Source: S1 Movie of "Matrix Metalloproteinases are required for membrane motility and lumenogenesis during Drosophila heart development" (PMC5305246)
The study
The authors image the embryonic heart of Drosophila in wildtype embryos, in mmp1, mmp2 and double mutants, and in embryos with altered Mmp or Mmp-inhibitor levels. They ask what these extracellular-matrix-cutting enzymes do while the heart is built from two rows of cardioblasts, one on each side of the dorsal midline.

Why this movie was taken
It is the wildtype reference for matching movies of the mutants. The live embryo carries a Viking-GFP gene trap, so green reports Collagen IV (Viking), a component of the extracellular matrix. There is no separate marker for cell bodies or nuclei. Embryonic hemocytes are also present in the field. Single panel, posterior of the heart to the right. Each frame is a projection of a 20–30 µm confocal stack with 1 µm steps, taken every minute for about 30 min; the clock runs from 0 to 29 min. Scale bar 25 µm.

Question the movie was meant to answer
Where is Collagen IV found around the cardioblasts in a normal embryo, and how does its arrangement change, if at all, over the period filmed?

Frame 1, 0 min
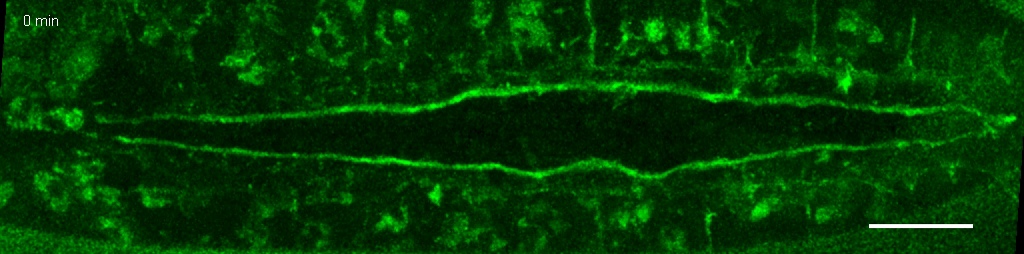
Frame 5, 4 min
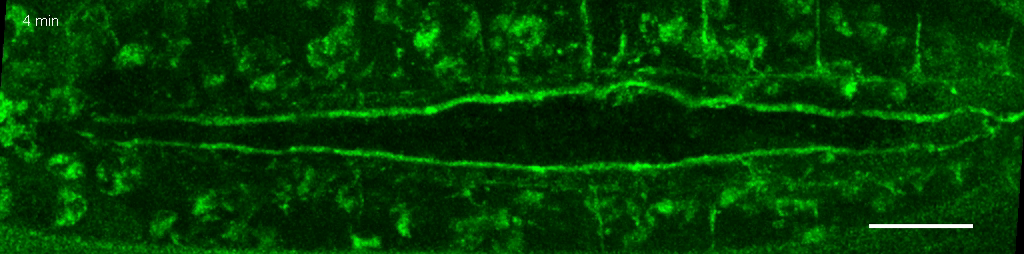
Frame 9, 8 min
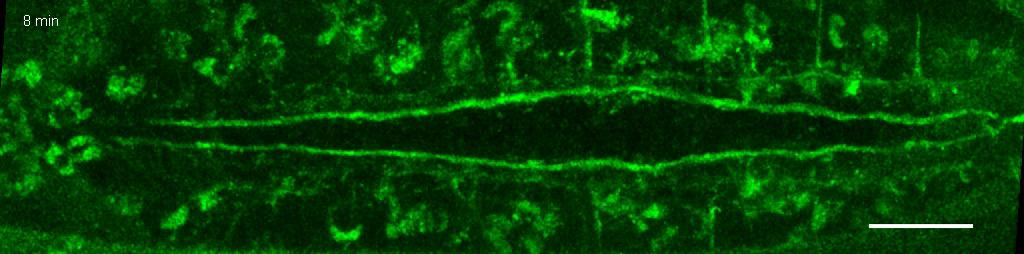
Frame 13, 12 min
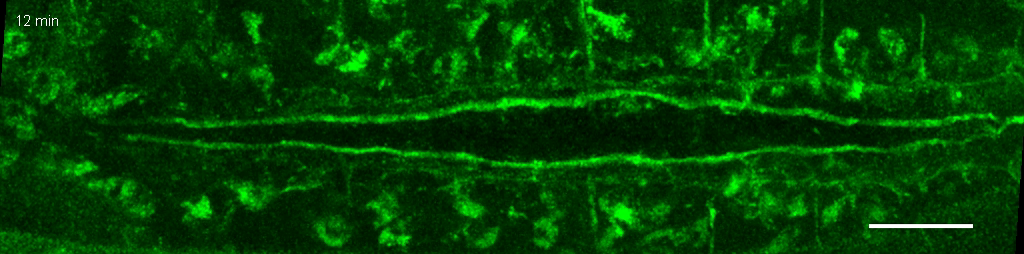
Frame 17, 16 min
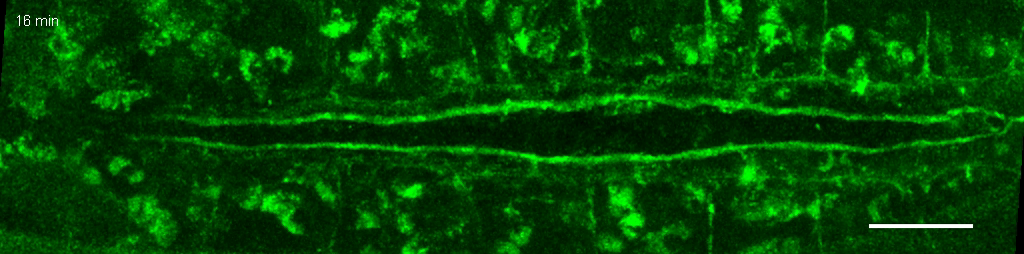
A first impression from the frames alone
Transverse strands spread apart along the body axis and the posterior apex retreats, so the tissue seems to lengthen as the rows close. Seen: the four clear strands on one side do not all stay put. The foremost stays level or slips slightly forward, the second barely moves, and the third and fourth shift steadily backward. By eye the rearmost moves about 5-6 µm over the movie, so the span of the four grows by roughly 10%. The posterior meeting point of the tracts moves backward by a similar amount, toward the edge of the field. This refines my earlier statement that the strands hold their positions. Inference: a graded displacement is not simple drift. It could be stretching of the heart along its axis while it narrows across the midline, or pull from posterior tissue. A change of embryo tilt or curvature could mimic it in projection.

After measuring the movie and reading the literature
Heart rows stretch lengthwise as they close
In six of six fly embryos filmed while the two rows of heart cells close, the tissue spreads along the body axis, by about 8-9% in half an hour in the two normal embryos and by about 12-15% in the part of the field beside the open gap.

What could not be tested comes first: there are no raw stacks, no cell borders and no cut or marked epidermis, so the cause of the movement is open and a depth effect is unlikely rather than excluded.

What is seen is firm. Beside the closing heart, transverse collagen strands spread apart along the body. The four on the upper side widen their span from 76.6 to 87.2 µm (13.8%), and three on the lower side widen by 14.7%. The rearmost moves about 6.5 µm back and the foremost about 4 µm forward. Marks along the two collagen tracts themselves spread by 12% between x=430 and 930, against zero in a static control. Drift cannot reverse direction along the axis, the frame is fixed, and straightening of the bowed rows gives only 0.6%.

The spreading recurs in 6 of 6 movies: about 9% over the field in the two wildtype embryos and 3-7% in the four mmp movies. One or two embryos per genotype, at unmatched stages, support no statement about Mmps.

In the wildtype nuclear movie the heart cells themselves move apart. Among 13 intervals between 14 consecutive nuclei, 9 widen, 3 stay and 1 narrows, with order kept. This suggests widening rather than insertion, in one row of one embryo.

The pattern is uneven, but less tidy than I first wrote. Extension is clearly strongest at x=450-720 in 3 of 6 movies (S1, S5, S6); S3 stretches further forward, and S2 and S4 show no clear peak. Anterior shortening appears in S1, S2, S5 and S6 but not S3. Posterior shortening appears only in S5. The rate is about steady in both wildtype movies, so timing does not tie it to closure.

Outer nuclei in S5 also extend (0.099 against 0.115 inside), which favours the heart being carried by its surroundings. Yet at x=460-790 the inner row stretches more (difference 0.055, CI 0.024-0.093), so a heart-specific share remains possible. Posterior pull alone fits poorly, since landmarks further forward move anteriorly.

The source paper does not report or plot this in the passages, figures and tables I opened. The nearest paper, PMC13260368, states that epidermis and trachea elongate anteriorly as closure completes. So tissue lengthening at about this stage is known; strain in the cardiac rows while the gap is open is what I did not find in print. The next test is 3D nuclear and membrane tracking in several wildtype embryos.

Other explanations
1. Drift alone: excluded; displacement changes sign.
2. Zoom or scaling: about 1%. The frame border is fixed, and S5 shortens anteriorly (-0.17±0.017) while the middle lengthens (+0.132±0.020).
3. Tilt or curvature: about 15%, not tested in 3D. By my geometry a whole-field tilt within a 30 µm stack gives under 1%, flattening a 25-30 µm bow over the field 3-4%; but 10% over about 140 µm could come from a bow of about 28 µm vanishing entirely, at the limit of the stack.
4. In-plane straightening: about 0.6%.
5. Posterior pull alone: about 5%. Middle and anterior landmarks move forward.
6. Heart-autonomous lengthening: about 25%. For: inner exceeds outer at x=460-790 in S5. Against: outer nuclei and S1 strands also spread.
7. Hemocyte tracking bias: unlikely, since seeded strands, tracts and nuclei agree.

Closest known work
PMC13260368 (opened, passages) is nearest. Same: Collagen IV::GFP marks cardioblasts, hemocytes and muscle attachment sites, and the discussion says that upon completion of dorsal closure, as head involution takes place, epidermis and trachea elongate towards the anterior. Differs: no heart-row strain in the passages read, and the stated time is at completion. Left as new: axial strain in the cardiac rows while the gap is still open, and its uneven pattern along the row.
PMC13227416 (opened, passages): closure rate, AP and ML gap length, cardioblast speed; gap length is not row length.
PMC7259718 (opened): no match to elongation terms.
PMC9148979 (abstract only): epidermal cell elongation under amnioserosa pull.

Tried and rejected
Ridge tracing that jumped to the outer collagen line, replaced in a check. Single seeds that latched onto hemocytes. Percentile strand slopes at x<430, contaminated. A first patch-tracking run with no output. Linking of detected nuclei, 20 tracks and a crash. The Euclidean spacing of the 14 nuclei (18.5 to 22.5 px) is inflated by zigzag, so the axial span is used instead. 'Compression at both ends' is narrowed: anterior shortening beyond about 2 SE in S1 tracts, S2, S5 and S6; absent in S3 (0.012±0.054); untestable in S4. Posterior shortening: S5 inner row only (-0.054±0.013), not its outer nuclei (0.029±0.071), while S1 still extends at x>700 (+0.054±0.017). 'Lateral tissue extends alike' is narrowed by a check. No genotype claim: mmp1 is lowest in both its movies, but stage is unmatched.

